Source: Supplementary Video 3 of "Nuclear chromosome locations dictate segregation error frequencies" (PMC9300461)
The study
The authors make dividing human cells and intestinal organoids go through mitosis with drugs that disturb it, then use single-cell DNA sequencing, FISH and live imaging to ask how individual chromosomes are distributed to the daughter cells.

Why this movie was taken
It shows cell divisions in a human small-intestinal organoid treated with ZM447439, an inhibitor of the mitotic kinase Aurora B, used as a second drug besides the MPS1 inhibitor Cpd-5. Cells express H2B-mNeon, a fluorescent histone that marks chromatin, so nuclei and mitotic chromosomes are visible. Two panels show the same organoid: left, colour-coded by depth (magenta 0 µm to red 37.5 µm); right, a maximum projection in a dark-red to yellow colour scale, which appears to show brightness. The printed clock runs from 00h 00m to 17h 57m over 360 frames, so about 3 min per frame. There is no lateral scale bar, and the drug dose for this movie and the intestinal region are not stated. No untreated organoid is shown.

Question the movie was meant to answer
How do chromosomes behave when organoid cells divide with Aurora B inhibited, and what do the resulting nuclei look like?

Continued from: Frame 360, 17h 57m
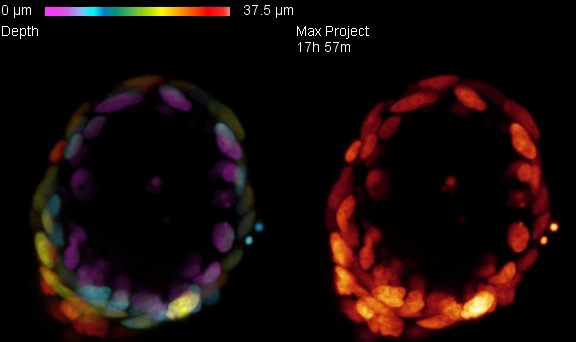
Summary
This organoid is a hollow epithelial ball whose cells divide to renew the wall. Normally, Aurora B releases faulty kinetochore-microtubule attachments, supports the checkpoint and helps complete cytokinesis. With ZM447439 present, cells entered mitosis repeatedly until about 16h 30m, condensing chromosomes into scattered clusters, arcs, rings or rosettes, with only brief bars resembling plates. Most stayed condensed for about 45 to 100 min. At least ten then pulled their chromosomes apart, usually unequally and within a few minutes (for example 02h 18m, 03h 18m, 06h 00m, 06h 27m, 11h 33m, 15h 30m). Many of these parts closed up again, leaving single lobed nuclei; other cells decondensed without any visible separation. Some cells died, with rim-condensed, fragmenting nuclei from about 06h 00m, 14h 48m and 16h 18m. The wall widened slowly for six hours, shrank abruptly at 06h 15m, probably through lumen leakage, then reinflated from about 12h, partly in steps. By 17h 57m the near wall had risen out of view, so the final lack of mitoses is uninformative.

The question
The movie answers partly. Chromosomes condense and gather but do not align stably, as the scattered clusters at 00h 00m, 05h 09m and 14h 33m show. Some cells exit undivided (03h 00m to 04h 00m, 05h 51m to 06h 12m). Many others separate their chromosomes raggedly, and the parts often rejoin as one nucleus (02h 57m to 03h 09m, 15h 27m to 15h 42m, 15h 42m to 16h 03m), while a few leave unequal bodies side by side (12h 03m). Resulting nuclei are lobed, ring-like, indented or clustered. For contrast, the study's untreated RPE1 cell forms a tight plate and two compact sets that stay apart, though it is another cell type. In HeLa cells, ZM447439 alone made about half the cells take over 70 min to leave mitosis, against none of the controls [PMC8197973]. A single nuclear marker and projection hide spindles, cell boundaries and some depth-wise splits, and individual chromosomes cannot be identified, so ploidy and any non-random segregation cannot be read. Without an untreated organoid, attributing the defects to Aurora B inhibition rests on other work.

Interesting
1. Two adjoining chromatin masses condensed together at 14h 00m, merged into one rosette with several arms, parted into about three groups at 15h 12m and re-fused into one broad nucleus. This may be a binucleate cell re-entering mitosis with extra spindle poles and compounding its ploidy. Confidence is moderate. Membrane and centrosome markers with DNA quantification would test it.

2. Nuclei drew together by about 14% across the ball within one 3-min frame at 06h 15m, shortly after two left-flank nuclei began to fragment; a smaller narrowing at 16h 18m also coincided with a death. I am confident of the deflation but not of its cause. Dying cells may open the leak. A lumenal dye with junction markers, compared with untreated organoids, would show where fluid escapes.

3. At 15h 03m to 15h 12m a dying nucleus was torn in two and part of it passed through the wall to the outside, where two spheres remained; at 16h 24m another cell broke up toward the lumen. Intestinal cells are usually shed apically, so the basal route is unusual. Confidence in the outward passage is fairly high, but its trigger is unknown. Caspase and polarity markers, with p53 loss, could test both.

